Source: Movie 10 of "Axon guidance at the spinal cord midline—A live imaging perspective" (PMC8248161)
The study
The authors culture intact spinal cords from chicken embryos (dissected at HH22, one day after unilateral in ovo electroporation) and film dI1 commissural axons at the floor plate, the ventral midline territory that these axons cross.

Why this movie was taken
Low-magnification films had limited resolution, especially in 3D, so single axons were filmed again with a ×40 silicone oil objective on a spinning disk microscope and 3D deconvolved. No gene is perturbed. The signal (white) is membrane-bound farnesylated tdTomato under the Math1 enhancer, which labels dI1 neurons and their axons; floor plate cells are not labelled. Both panels are maximum projections of the same z-stacks: top, rostro-caudal view (r up, c down); bottom, dorso-ventral view (d up, v down). A 3D rotation is also included. A white arrowhead marks the growth cone followed; white arrows are the authors' pointers. One stack every 15 min; printed clock 4.25 to 9.00 h. Scale bar 10 µm.

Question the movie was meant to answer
What shape and activity does a growth cone have in each axis while it is within the floor plate?

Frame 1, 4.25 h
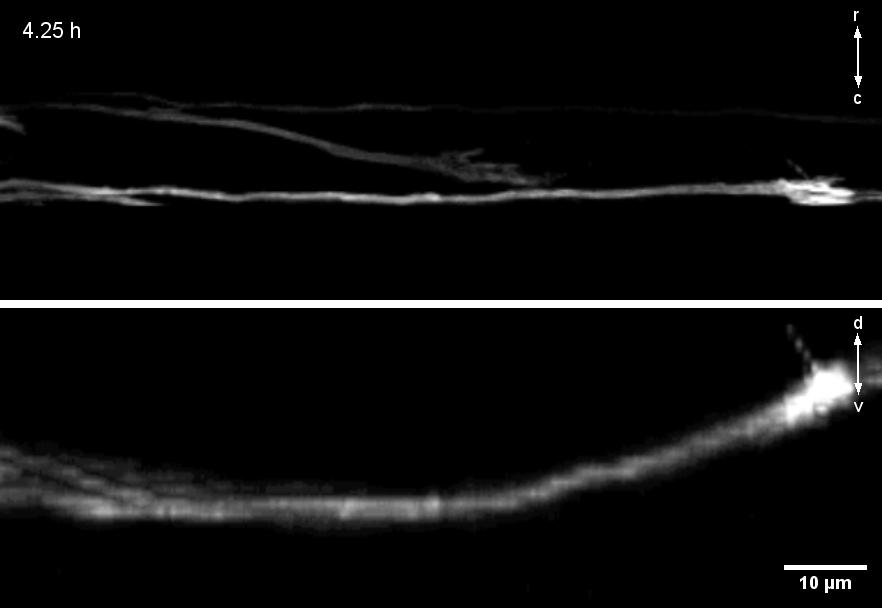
DI1 commissural neurons sit in the dorsal spinal cord and send axons ventrally, across the floor plate and then, in most cases, rostrally along its far border. From other work, netrin-1 and Shh draw them to the midline, axonin-1/NrCAM contacts support entry, and Slit and semaphorin signals help expel them. The growth cone does the steering: actin-driven filopodia and lamellipodia sample unlabelled floor plate cells and basal lamina while microtubules consolidate the axon behind. Filming two axes with membrane tdTomato asks how this sensor is shaped among floor plate basal processes, which in other work form narrow corridors for the axons (PMC7775108).

Several axons are now at different stages of a crossing that runs left to right. The brightest has laid down a nearly straight shaft and ends in a compact growth cone at the far side, with a thin filopodium angled rostrally and dorsally. Its shaft dips ventrally and then climbs, probably following the curved floor of the cord. A dimmer axon veers caudally toward this shaft and ends in a splayed, multi-fingered growth cone. A slender entry-side axon lies against the bright axon and runs out of the imaged volume caudally, so its apparent tip is not a growth cone. Another growth cone just shows its fingertips at the entry side. A thin, faint axon spans the whole field, so at least one earlier axon has probably crossed already. One time point cannot show which tips are advancing.

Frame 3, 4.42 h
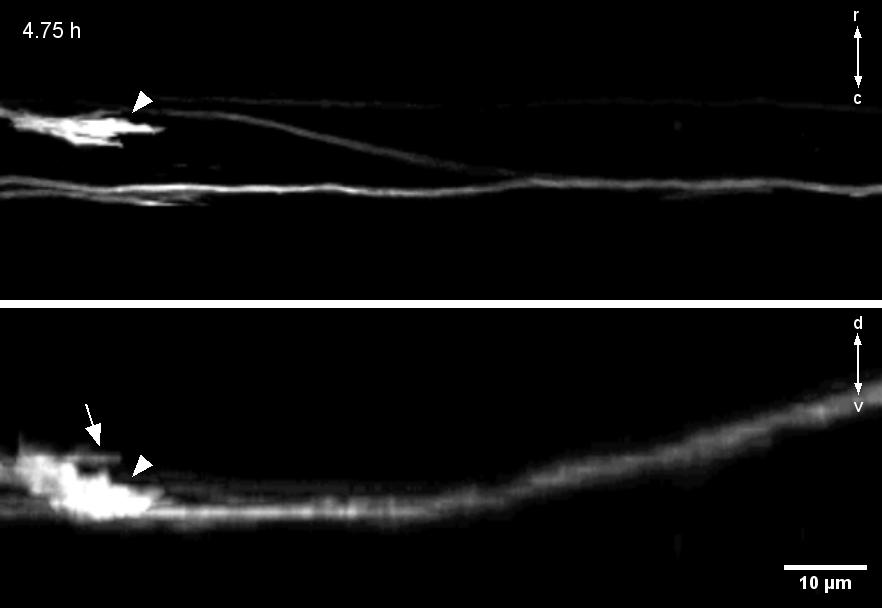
By 4.75 h on the printed clock, the new dI1 growth cone has entered the field and its tip has moved roughly 15 µm in half an hour. It came in with two slender forward fingers and one filopodium pointing dorsally. Its body has since descended toward the ventral floor, the dorsal filopodium has shrunk to a stub near the rear, and a separate process now points forward along the dorsal side. This turnover suggests actin protrusions sampling floor plate cells above while the growth cone crosses. Its body is about 2-3 µm wide rostro-caudally and about 5 µm deep dorso-ventrally, up to 7 µm. A thin axon in these films looks about 1 µm by 2 µm, so axial blur exaggerates the depth without fully explaining it.

The far-side growth cone has moved out of view, leaving only shaft, so that tip was advancing. The dimmer, splayed growth cone reached the bright axon, and a thickening then travelled onward along it, most simply explained by fasciculation, probably through adhesion molecules. At the entry side, a faint set of splayed strands lies against the bright axon, probably a further growth cone.

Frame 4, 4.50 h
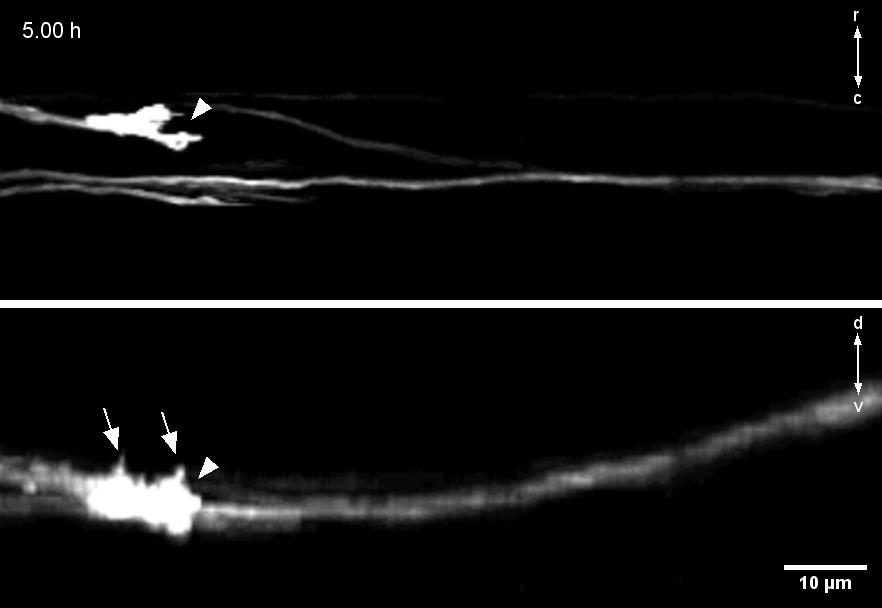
By 5.00 h on the printed clock, the followed dI1 growth cone has settled along the ventral floor and split its leading edge into a rostral and a caudal lobe, the caudal one slightly ahead. Its front gained about 5 µm in 15 min, less than the earlier pace. Actin protrusion may now be divided between two directions, or an unlabelled obstacle may stand in the cleft: in a companion film of this study, a growth cone split for a while around a floor plate basal foot. A thin shaft is now visible behind it, as expected where microtubules consolidate the axon. Dorsally, the forward process has gone and two short spikes stand at the rear and front, while the front also bulges ventrally. It thus probes along both axes, probably contacting floor plate cells above and basal lamina below, though contact is not visible.

The faint splayed growth cone at the entry side has moved about 12 µm forward, its strands now straddling the bright axon both rostrally and caudally. Crossing growth cones can therefore spread rostro-caudally by several micrometres when they run along another axon. The thickening farther along that axon moved a similar distance onward, supporting a growth cone travelling along it.

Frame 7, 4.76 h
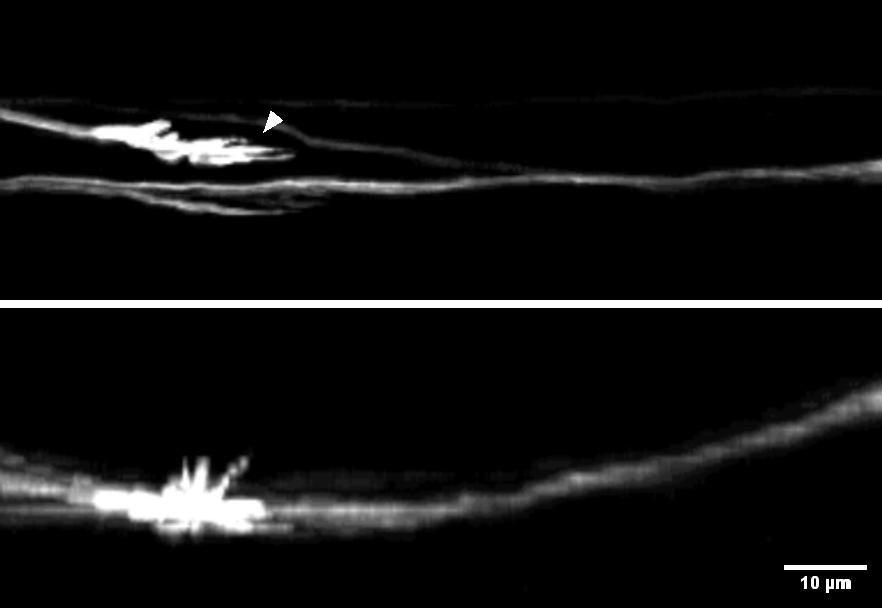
By 5.25 h on the printed clock, the followed dI1 growth cone has resolved its split: the caudal lobe has become the leading edge and the rostral lobe remains as a short side stub farther back. The front gained about 9-11 µm in 15 min, about double the previous pace, which fits the idea that concentrating protrusion in one direction speeds advance. Since its rear barely moved, the growth cone nearly doubled in length, tapering into fine forward fingers; the axon shaft behind has probably not yet consolidated into this stretch.

Its body has flattened along the ventral floor, yet three or four dorsal spikes, up to about 5 µm, now rise from its middle and front, and the rear spike has gone. These are probably filopodia sampling floor plate cells above, while short ventral bumps may probe the basal lamina. The faint growth cone astride the bright axon gained only 1-2 µm and has narrowed to a few curved strands on its caudal side.

The view now begins rotating on this same stack, so subsequent slight shifts are not growth.

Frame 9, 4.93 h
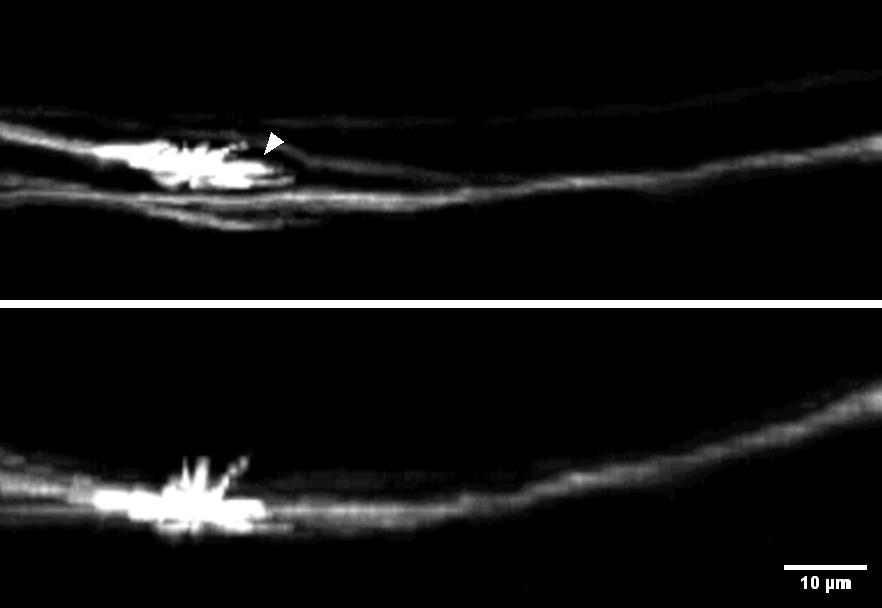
The dI1 growth cone has not grown or moved here. This is still the 5.25 h stack being turned, as the unchanged dorso-ventral projection confirms, so the growth cone's apparent broadening and its drift toward the neighbouring axon come from the new viewing angle.

The turn clarifies its architecture. Short spikes that were largely hidden end-on against the body now fan out along its edge, matching the dorsal spikes in the side view. They are therefore discrete finger-like protrusions, probably actin-filled filopodia, separate from the forward fingers at the leading edge. The growth cone thus extends along its path while probing dorsally at the same time, probably among floor plate cells.

The far stretches of the bright axon and the faint spanning axon both swing upward as the view tilts, so both climb dorsally on the far side. This supports the earlier idea that crossing axons follow the curved floor of the cord.

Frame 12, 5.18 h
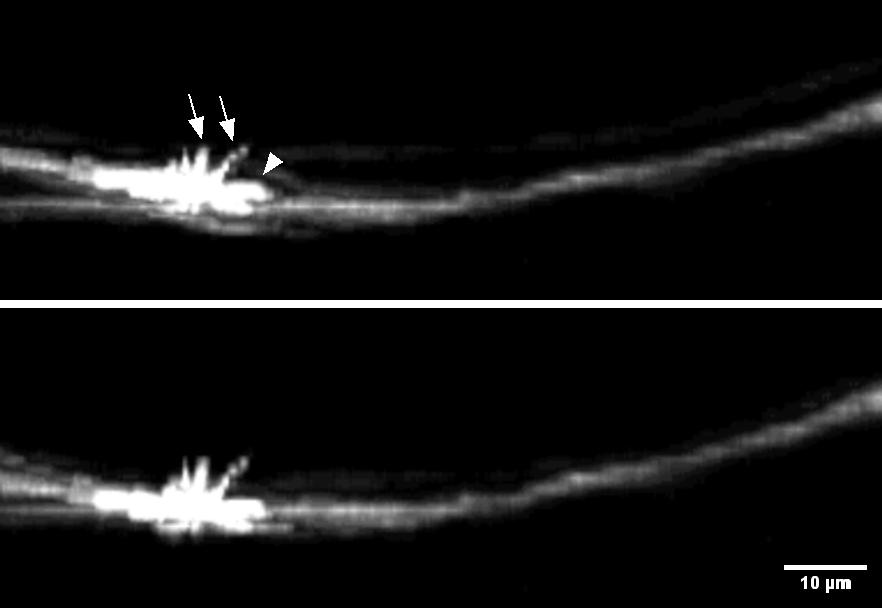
The dI1 growth cone has still not moved: the same 5.25 h stack is turning until the rotated view nearly matches the unchanged dorso-ventral projection. Its merging with the bright axon is therefore overlap along the line of sight, not new contact.

The turn shows how the growth cone is confined. Its body, the bright axon and the entry-side axon collapse into one shallow ventral band, so they travel side by side at similar depth. From other work, commissural axons pass between floor plate somata and the basal lamina, through narrow corridors between the branched basal processes of the floor plate cells (PMC7775108), and this layering fits such a path.

The two marked spikes, roughly 4-5 µm long, stand out more as the view turns, so they point mainly dorsally, out of the band. One is upright, while the one nearer the front leans forward and looks beaded. They are probably filopodia reaching between floor plate cells to read contact or guidance cues while the leading edge advances below, though the unlabelled partners cannot be seen.

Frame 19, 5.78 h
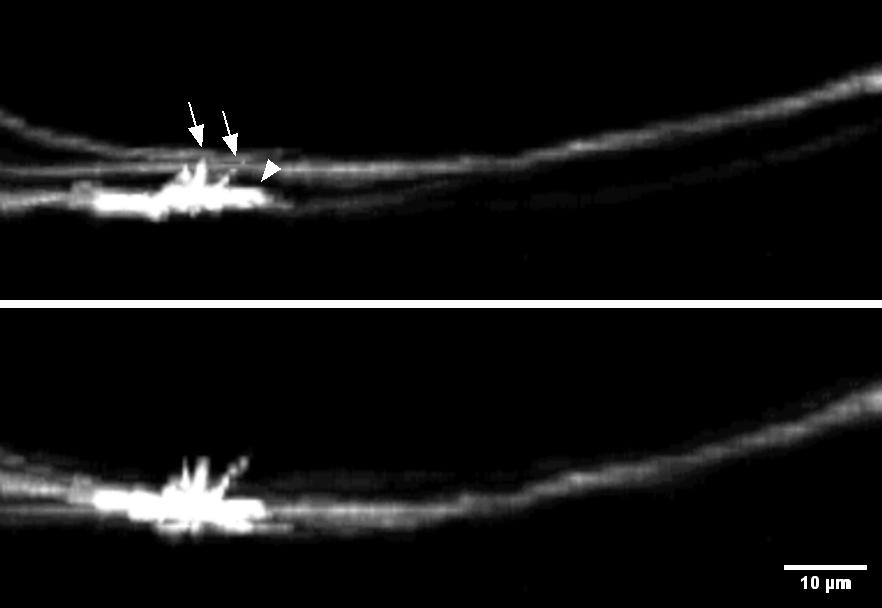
The dI1 growth cone still has not advanced. This is the 5.25 h stack turning through the true side view and beyond it, while the dorso-ventral projection stays the same. The extra angle confirms that the growth cone travels beside its neighbours without merging with them. A dark gap reopens between its body and the bright axon, now with their order reversed, as expected for structures at similar depth but separate rostro-caudal positions. Extensive fasciculation along the body therefore looks unlikely at this moment, although fine contacts could go unresolved.

The two marked spikes appear longest near the side view and foreshorten past it, so they do project mainly dorsally. Because they stay narrow and separate through the turn, they are finger-like filopodia and not the edges of a broad sheet. The growth cone thus probably samples the floor plate cells above through discrete probes while its flattened body keeps to the ventral corridor. A single stack cannot show how long each probe lasts.

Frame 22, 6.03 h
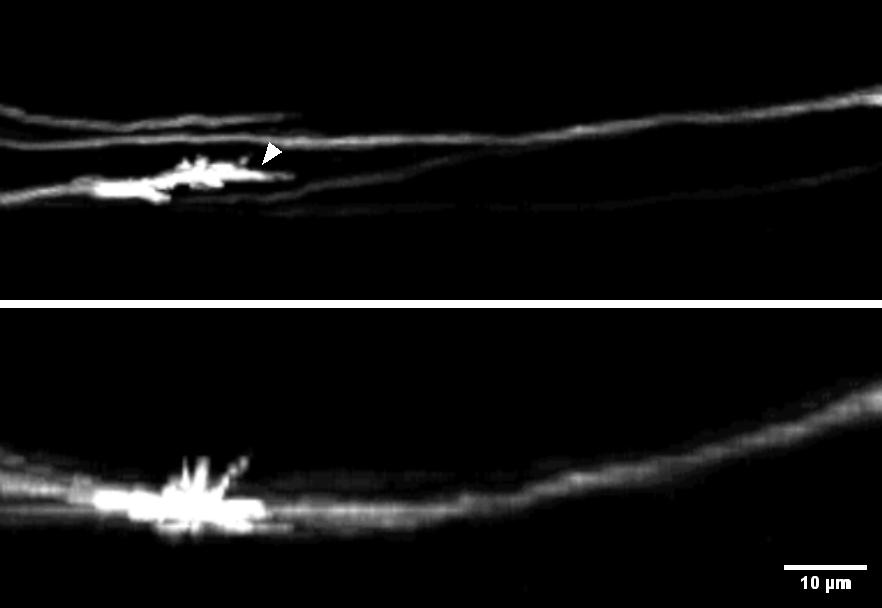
The dI1 growth cone is still held at the 5.25 h stack, with no growth in the unchanged dorso-ventral projection. The turn now approaches a rostro-caudal view from the opposite face, so the order of the axons is reversed.

From here the growth cone is a slim blade, roughly 3 µm across but over 20 µm long, ending in a fine forward finger. The dorsal spikes foreshorten to stubs, so most of its lateral probing at this moment is directed dorsally, probably among floor plate cells. The side stub left from the earlier rostral lobe stands clear near the rear.

The growth cone also runs in its own lane, with dark gaps of a few micrometres separating it from the bright axon on its caudal side and the dim axon on its rostral side. That dim axon converges with the bright one farther ahead, supporting the earlier fasciculation reading, while the faint spanning axon stays separate. The growth cone therefore probably advances here mainly on floor plate cells or basal lamina, although unlabelled axons could also support it.

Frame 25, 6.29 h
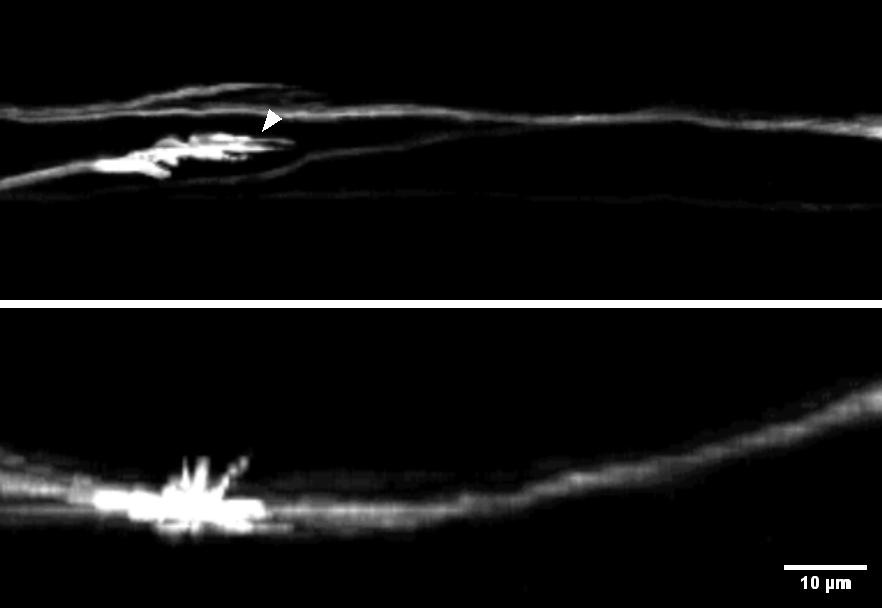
The dI1 growth cone is still held at the 5.25 h stack, so nothing has grown. The turn passes through the opposite rostro-caudal face and slightly beyond.

Near face-on, the dorsal spikes collapse into the body and the front resolves into two or three closely parallel strands separated by narrow clefts, ending in fine forward fingers. This refines the earlier "slim blade" description: the front is probably a bundle of forward-directed protrusions rather than one solid sheet, though foreshortened dorsal spikes may add to the strands. The rear side stub remains the clearest lateral process, so exploration along the rostro-caudal axis is limited here.

The bright axon's far stretch levels out face-on, so its climb is dorsal, with no rostral turn yet within this field. The entry-side axon diverges caudally from it by a few micrometres until it leaves the imaged volume. The faint strands between the two probably belong to the dim growth cone that had straddled the bright axon.

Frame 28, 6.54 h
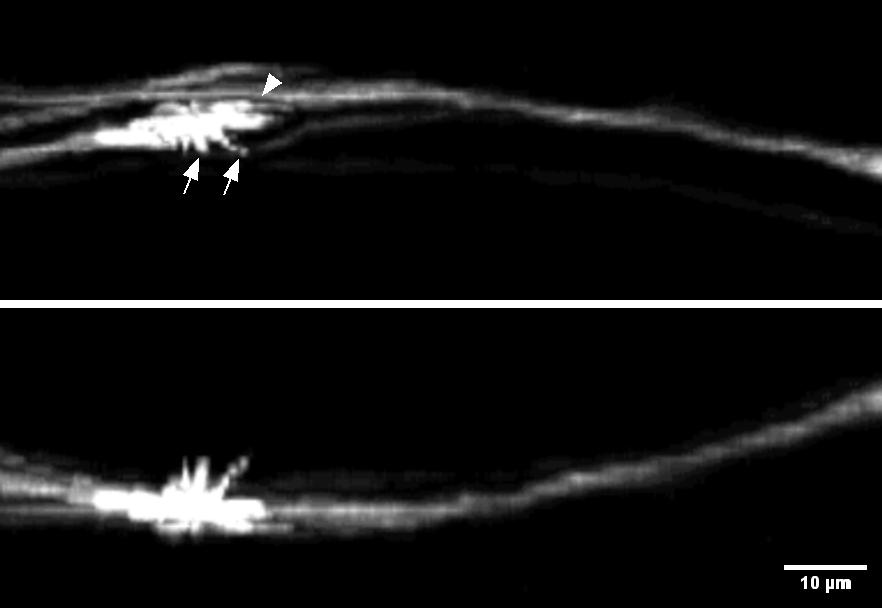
The dI1 growth cone has still not advanced: the same 5.25 h stack is turning past the opposite rostro-caudal face, and the dorso-ventral projection is unchanged. Its marked spikes re-emerge from the body on the same side toward which the far stretches of the bright and faint axons now swing. Since those stretches climb dorsally, the spikes' dorsal direction is confirmed from a second side. They line the middle and front, with the foremost still beaded and leaning forward, so probing of floor plate cells is probably concentrated near the leading region. The approach of that spike to the dim axon could be overlap along this oblique line of sight, not contact.

The turn also separates two shafts on the entry side that had nearly overlapped. The entry-side axon appears to come in more dorsally and cross the bright axon obliquely. The shared shallow band noted earlier therefore applies around the growth cone, while axons probably enter it from slightly different depths.

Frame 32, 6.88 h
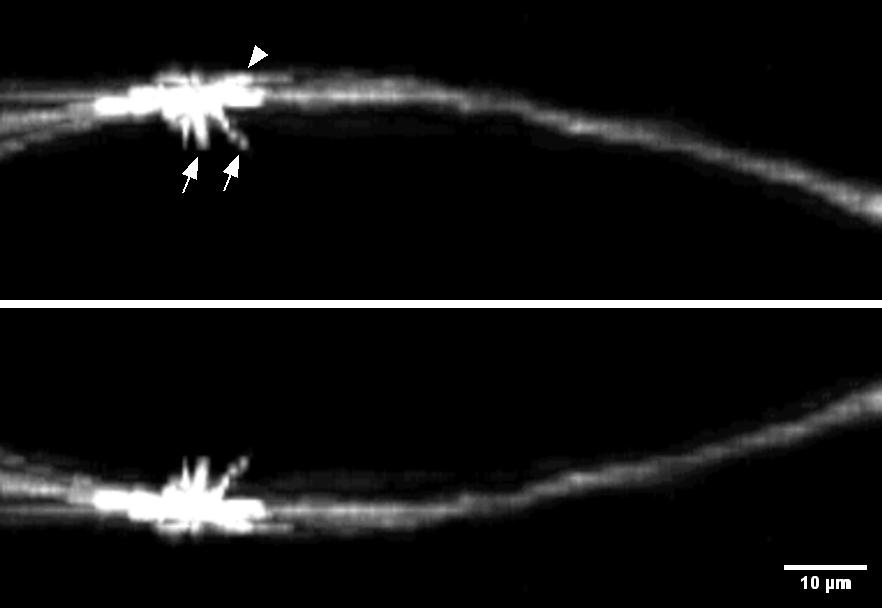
The dI1 growth cone has still not advanced: this is the 5.25 h stack, now turned to the opposite side view, nearly an upside-down match of the unchanged dorso-ventral projection. Its marked dorsal spikes lengthen steadily again to about 4-5 µm, so their dorsal reach holds up from both sides.

This angle makes the growth cone's dorso-ventral asymmetry clear. Long, separate spikes project dorsally, while its ventral face carries only bumps of roughly 1-2 µm and a thin finger running forward a few micrometres past the blunt tip. Basal lamina may limit ventral extension while leaving a surface for forward growth, whereas filopodia can probably slip between floor plate cells above; neither partner is labelled.

The neighbouring axons collapse back into the ventral band around the growth cone, but fan apart on the entry side. The entry-side axon lies most dorsal there, supporting its more dorsal approach before entering the shared corridor.

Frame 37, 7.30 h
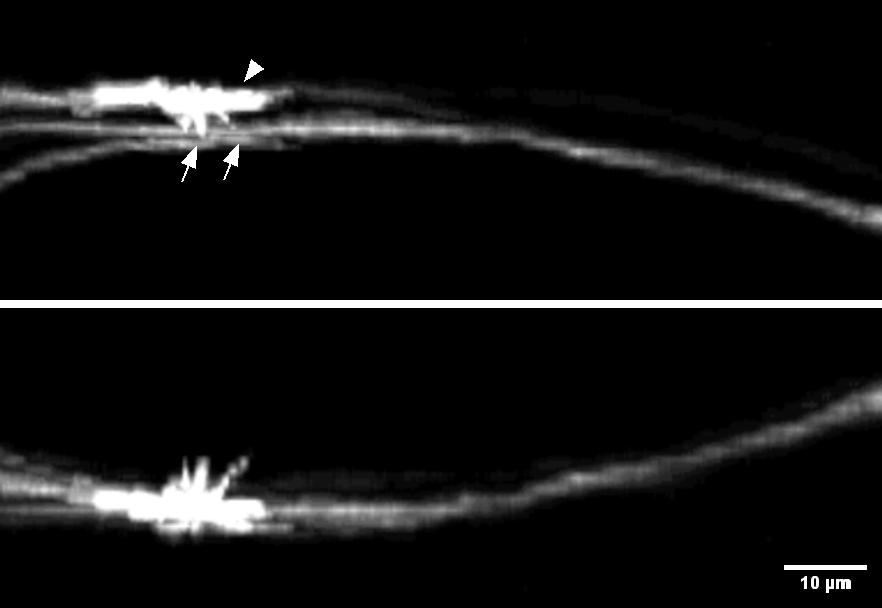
The dI1 growth cone has not advanced: the 5.25 h stack is turning past the side view, back toward its starting orientation, and the dorso-ventral projection is unchanged. The leading spike's tip looks detached and then lost because it shortens along the line of sight and neighbouring axons overlap it. That is not retraction, and its meeting with those axons is not proof of contact.

As the band of axons opens again, the growth cone separates from the bright axon along most of its length, and the entry-side axon lies on that axon's other side. This supports the view that the growth cone is not tightly fasciculated here. Just ahead, the dim axon slants toward the bright axon, passing close to the forward finger in this oblique view. The growth cone may therefore soon meet an axonal surface as well as floor plate cells, and could either join it by adhesion or pass it; this single stack cannot show which.

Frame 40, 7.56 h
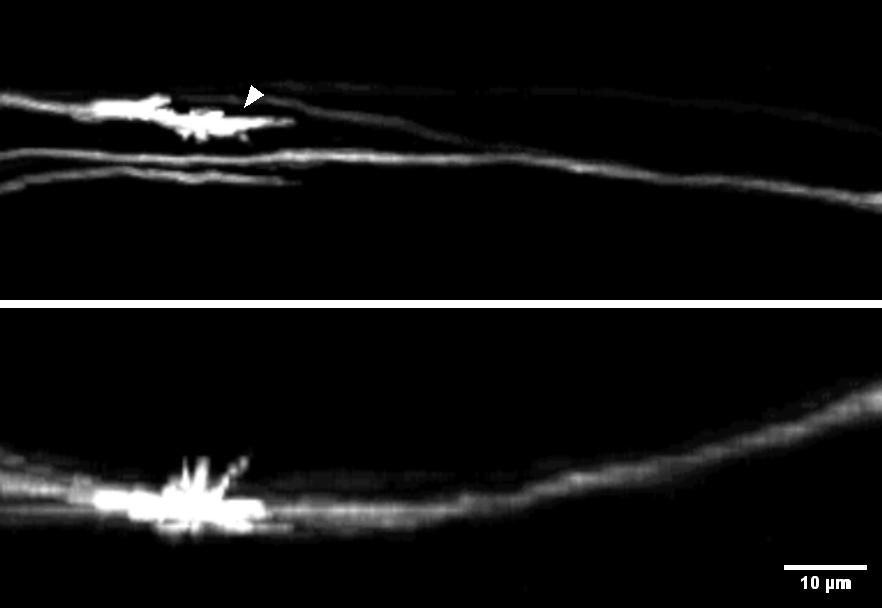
The dI1 growth cone has still not advanced. The 5.25 h stack has turned to within about 20 degrees of its starting rostro-caudal view, and the dorso-ventral projection is unchanged. As the dorsal spikes swing toward the line of sight they shorten to stubs on the body's caudal edge, and the short rostral side stub near the rear stands clear again, so most lateral probing is dorsal at this moment.

The dim axon passes about 2 µm rostral to the forward finger, then slants caudally to the bright axon. If the growth cone keeps straight, it would probably meet that axon roughly 10 µm ahead.

The entry-side axon diverges caudally on the far side of the bright axon and stops where the imaged volume ends, level with the growth cone's front. This is a cut shaft, so it offers no second growth cone to compare at the same stage of crossing.

